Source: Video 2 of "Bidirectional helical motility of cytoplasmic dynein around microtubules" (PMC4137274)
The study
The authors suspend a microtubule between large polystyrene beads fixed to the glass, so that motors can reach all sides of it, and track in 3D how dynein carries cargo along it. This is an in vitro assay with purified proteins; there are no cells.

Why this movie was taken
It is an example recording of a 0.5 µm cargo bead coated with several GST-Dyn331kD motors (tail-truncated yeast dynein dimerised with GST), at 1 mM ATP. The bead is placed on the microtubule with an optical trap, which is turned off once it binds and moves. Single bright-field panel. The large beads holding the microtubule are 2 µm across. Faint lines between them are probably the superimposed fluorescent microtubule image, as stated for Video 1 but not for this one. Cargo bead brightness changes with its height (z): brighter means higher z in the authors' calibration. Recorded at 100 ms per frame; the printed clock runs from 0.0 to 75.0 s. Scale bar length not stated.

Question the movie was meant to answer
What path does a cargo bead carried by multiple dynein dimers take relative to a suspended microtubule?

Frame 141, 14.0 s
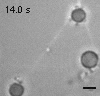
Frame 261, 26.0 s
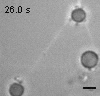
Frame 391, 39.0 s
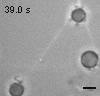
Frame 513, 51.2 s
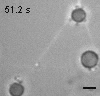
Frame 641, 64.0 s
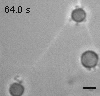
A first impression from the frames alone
Turn durations scatter only about as much as a nearly one-way 13-step walk would allow. Seen (rise times in the notes): 4.8, 12.4, 18.4, 21.6, 26.6, 33.0, 39.0, 42.8, 45.2, 50.4, 59.0, 64.6 and 71.8 s. The twelve circles last 7.6, 6.0, 3.2, 5.0, 6.4, 6.0, 3.8, 2.4, 5.2, 8.6, 5.6 and 7.2 s, with mean about 5.6 s, SD about 1.8 s and CV about 0.33. Inference: thirteen random sidesteps, all one way, would give a CV near 1/sqrt(13) = 0.28. A simple biased walk on 13 protofilaments matches CV 0.33 with only about one reverse sidestep per six forward ones. So the threefold spread in turn time may need no change of motor state, contrary to the notes' suggestion. Established: single yeast dynein dimers sidestep frequently to both sides with at most a weak bias. A team must then either average its members' sidesteps (smaller cargo steps, less noise) or rectify them. Twelve turns leave the CV uncertain by roughly a fifth or more, and tether swing adds timing noise.

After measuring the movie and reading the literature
Dynein cargo's uneven circling fits random sidestepping
One bead pulled by several dynein motors took 2.4 to 8.4 seconds per circle around its microtubule, a spread no larger than mostly one-way, randomly timed sideways steps would give, although twelve circles are too few to rule out a moderate change in the motors as well.

What cannot be settled comes first. The decisive experiment, angular noise against motor number over many beads, is not possible here: one bead was tracked well and its motor number is unknown. Twelve turns are also too few to exclude a moderate change in the motors. In simulations, shared rate changes with a CV of 0.20 would pass my test in 31% of samples.

The observation itself is confirmed. A bead carried by several GST-dimerised yeast dyneins made twelve turns averaging 5.6 s with CV 0.32 (bootstrap 0.17-0.43); timing by falls or midpoints gave 0.31 and 0.38. Counting a brief brightening at 58 s separately gives 0.39.

The long turns are long mainly because the bead travels further along the microtubule before completing them: duration correlates with pitch at 0.83-0.93, while speed varies by only 16%. The scatter is therefore in sideways progress per distance travelled. Variances of the three parts of a turn add nearly as independent increments would (ratio 1.10, bootstrap 0.46-1.73), although two of the parts correlate at 0.41 and the test is weak.

Backward motion is visible near the top of the circle: 3 large jumps back against 28 forward, or 7 against 38 at a looser threshold. Simulated walks of 14 steps per turn reproduce the backward counts with reverse/forward ratios of about 0.1 to 0.35, which includes the reader's one in six, but not with strictly one-way steps. They give too few medium-sized forward jumps, about 25 against 38; half-size steps do better. Bead swing was modelled only as simple noise, so this is a hint of averaging within the team, not evidence for it.

The behaviour is not general. Of four other movies, only Video 5 (monomers) resembles it, with six intervals at CV 0.37. Video 3, the same dimer, wanders both ways, 26 jumps against 39. The other two cannot test it.

The paper plots pitch per rotation, pooled over 15 beads, and reports that single dimers switch sideways direction more often than teams. Its Figure 2A probably includes this run. I found no analysis of turn-time noise in it. The closest independent paper I opened reports highly variable rotation pitch at low dynein density, and another suggests few-motor fluctuations.

Seen: turn scatter, its link to pitch, and mostly forward sideways jumps in one bead. Untested: that the jumps are protofilament steps, whether the team averages or rectifies, and whether motor state also changes. The reader's main point, that the spread may need no change of motor state, stands as sufficiency only.

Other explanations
1. Changing motor state or number engaged, on top of random stepping (about 25% that it carries a substantial share). For: turn parts 1 and 3 correlate at 0.41; Video 3 behaves differently with the same construct; the paper's Figure 5 proposes such changes. Against: serial correlation near 0.2 or below, no trend, ratio 1.10, all weak with 12 turns.
2. Fluctuating axial speed (about 5% as main cause). Against: speed log-variance 0.026 of 0.137.
3. Timing noise or tether swing (about 5% as main cause). Assumed 0.2-0.4 s errors give 0.08-0.32 of 3.18 s2. It may create or hide single backward jumps.
4. Fewer, larger jumps: simulated 7 or 10 steps per turn predict about 8 or 15 forward jumps over 0.4 px against 28 seen, so disfavoured, though a 250 nm jump occurs at 15.6-15.8 s.

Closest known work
Nearest: PMC4137274, the source (opened): same assay, pitch scatter plotted, single dimers more erratic than teams.
PMC4569553 (2015, opened in passages): microtubules gliding on mammalian dynein show variable pitch, sometimes switching between constant pitches, and highly variable pitch at low motor density; it already contrasts collective bias with erratic single motors. Differs in geometry and motor, and the passages read give no walk-noise estimate.
PMC9537190 (2022, opened in passages): axonemal dynein beads on suspended microtubules, pitch 0.65 +/- 0.36 um between beads; suggests few-motor fluctuations for cytoplasmic dynein's two-handed motion.
PMC6783262 (opened in passages): dynein beads rotate round obstacles; no randomness found.
PMC4407264 (not open; title only): kinesin-8 sideward random walk.
PMC11420169, PMC6978368 (search abstracts only): dynein stepping.
Left as new: a turn-to-turn noise estimate for one bead, and that its turn time follows pitch rather than speed.

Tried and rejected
Angular mean-square displacement in a narrow zone plateaus because fast stretches leave the zone, so it gives no usable diffusion value; the reader's refutation test therefore remains unrun. Dark-phase tracking: contrast too weak; the 58.0-59.0 s flicker may be a hidden reversal. Variance-additivity as proof of no state change: withdrawn after the power simulation. My earlier statement that half- or third-size steps with ratio about 0.6 fit equally well: withdrawn for half-size steps, since a check gives 3 or fewer large back jumps in only 6-7% of samples; third-size steps remain possible (18-19%). Direct step finding was not attempted. view_frames at gain 2 saturated.

